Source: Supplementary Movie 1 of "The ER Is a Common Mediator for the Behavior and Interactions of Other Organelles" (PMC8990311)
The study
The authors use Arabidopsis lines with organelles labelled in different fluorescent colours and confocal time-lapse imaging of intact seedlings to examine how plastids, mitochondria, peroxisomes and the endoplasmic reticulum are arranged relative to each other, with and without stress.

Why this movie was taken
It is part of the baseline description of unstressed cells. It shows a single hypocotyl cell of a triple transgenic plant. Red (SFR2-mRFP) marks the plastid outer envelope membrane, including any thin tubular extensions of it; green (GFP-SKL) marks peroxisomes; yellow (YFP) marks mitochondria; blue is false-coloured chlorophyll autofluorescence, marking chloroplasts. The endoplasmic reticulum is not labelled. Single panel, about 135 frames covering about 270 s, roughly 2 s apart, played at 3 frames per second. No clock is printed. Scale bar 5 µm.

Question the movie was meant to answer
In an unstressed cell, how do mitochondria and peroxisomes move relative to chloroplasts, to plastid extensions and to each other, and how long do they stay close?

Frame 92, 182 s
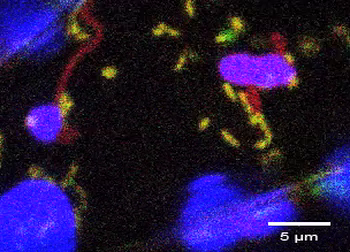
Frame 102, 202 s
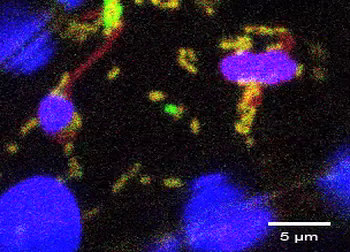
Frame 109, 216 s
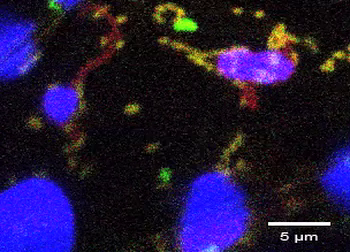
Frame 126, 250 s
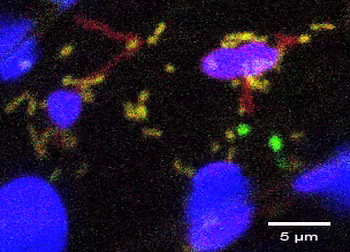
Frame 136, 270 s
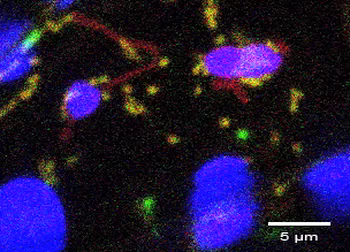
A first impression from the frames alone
A stromule fork collapses toward one apex twice, as if its junction slid along the branch. Seen: a side branch is present at about 222–246 s, and near 250 s the junction has become a sharp bend near the former branch tip. A longer branch is back at 254 s, and by 266–270 s there is again a single apex displaced toward the former branch. The open fork looks like a three-way ER junction. Established: ER tubule junctions slide, and stromules can align with ER. Inference: the plastid tubule either copies ER junction sliding or zips along its own branch under tension. Simple branch retraction plus bending is the main rival.

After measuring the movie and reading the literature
A forked plastid tube's junction moves in jumps
A thin forked tube on a chloroplast keeps its branch point nearly still, then twice shifts it by more than a micrometre within seconds; only the first of these shifts looks like the branch point sliding along its side branch, and in the second the side branch shrank first.

Two limits come first. The tests that would decide the mechanism (ER or cytoskeleton label, inhibitors, faster 3D imaging) cannot be run on this movie. And the test named by the first reader, a fixed tip with a moving junction, is met in only 1 of 2 collapses.

Chloroplasts can push out thin tubes called stromules. In this unstressed Arabidopsis hypocotyl cell, one small chloroplast has a long stromule that is a three-way fork from about 222 s. Both reported collapses are real: the tube stays continuous after the mitochondrial signal is subtracted, frames are not spliced, and a neighbouring plastid barely moves. The junction is almost still over frames 112-124 (median step 0.12 µm per 2 s), then moves 1 µm or more in single steps.

In the first collapse the branch falls from 2.0 µm to 0.3-0.7 µm while its tip is at the same place before and after; the junction advances 1.3-1.6 µm. That looks like sliding. Against it, the tip is 0.5-0.7 µm short in the one intermediate frame, a mitochondrion covers the junction, and the skeleton gives a longer remaining branch (1.46 µm). In the second collapse the branch shortens from 3.70 to 2.32 µm with the junction fixed, and only then does the shaft swing over, ending as a two-cornered bend. This is the stated refuting condition. A third fork, on another stromule in the same movie, shortens and bends together. So sliding is at best one case in three.

The tension argument also needs turning round. By inference, equal tension favours an open Y, whereas the V of about 60° needs a hold or pull at its apex; the V relaxing back to a Y at frames 127-130 fits that. I favour intermittent attachment to moving ER or cytoskeleton, with retraction plus pulling for the second collapse and sliding or pulling undecided for the first. The cause is inferred, not seen.

No other opened movie repeats the collapse (0 of 4); movie 3 has a T-shaped end that simply loses an arm. All figures of the source paper were opened and none follows a fork. The nearest paper I opened shows ER contacts pulling, releasing and bending stromules, and another places kinks and branches at cytoskeletal anchors. The 2011 papers on stromule branching and ER could not be opened and may contain it. What is left is a measured time course of one fork: a modest new case of known behaviour.

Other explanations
1. True junction sliding along the branch. For: 1 of 2 events; branch 2.0 → 0.3-0.7 µm with the tip at x = 144 before and after and the junction advanced 1.3-1.6 µm. Against: the tip is 0.5-0.7 µm short in the intermediate frame, a mitochondrion covers the junction, event 2 meets the finder's refuting condition, and the third fork is mixed. About 30% for event 1, below 10% as the account of both.
2. Branch retraction plus independent bending or pulling of the shaft. For: event 2 in full; the third fork; the partial shortening at frame 125. Against for event 1: the tip is back at its old place when the V is formed, so retraction would have to be replaced by pulling the shaft out by the same amount within 2 s. About 85% for event 2, 50% for event 1.
3. The stromule copies ER junction movement. Consistent with published ER-stromule alignment; cannot be tested here. About 50% as the underlying scaffold, not exclusive of 1 or 2.
4. Focus change or a second crossing tube. Against: arms stay continuous and bright in frames 126-136. Below 7%.
5. Drift, splicing or display artefact: not supported.

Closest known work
Nearest opened: PMC10726010 (passages read), same group, 2023. Plastid-ER contact patches pull stromules out, release them to retract and bend them into hooked forms in step with ER reorganisation; it says branching occurs through alignment with ER tubules. Same: local pulling, retraction, reshaping. Left as new: junction and tip positions of one fork over time, showing a still junction that jumps.
PMC5815851 (passages read): kinked or branched stromules at microtubule junctions, kinks at actin anchor points. Same: anchored kinks and branches. Differs: no junction sliding in the passages read.
PMC11094753 (passages read): stromules extend, branch, kink and retract in seconds to minutes (citing Gunning 2005); fork geometry modelled statically.
PMC4719081 (passages read): stromule-ER co-alignment.
Not readable: PMC3091094 (Schattat 2011, stromule branching coincides with ER dynamics) and PMC3172846 are outside the open collection and are probably the closest of all; Gunning 2005 was known only from reference lists. They may already show this.

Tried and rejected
Least-cost path tracing cut corners and put the junction too far right in several frames (e.g. 128-131), so its junction positions were dropped. The skeleton rounds acute angles at frame 126, so column profiles were added as a separate check. Comparison with the Fermat point was not used as a test, since the arms are kinked and the anchors unknown. Skeleton tip changes below 1 µm are not interpreted. One mitochondrion carrying the junction was not accepted: identity across 2 s gaps is unproven. Tests that could not be run: ER or cytoskeleton coincidence, drug treatment, sub-second or 3D sampling. The third fork and movie 3 were read by eye, not tracked.

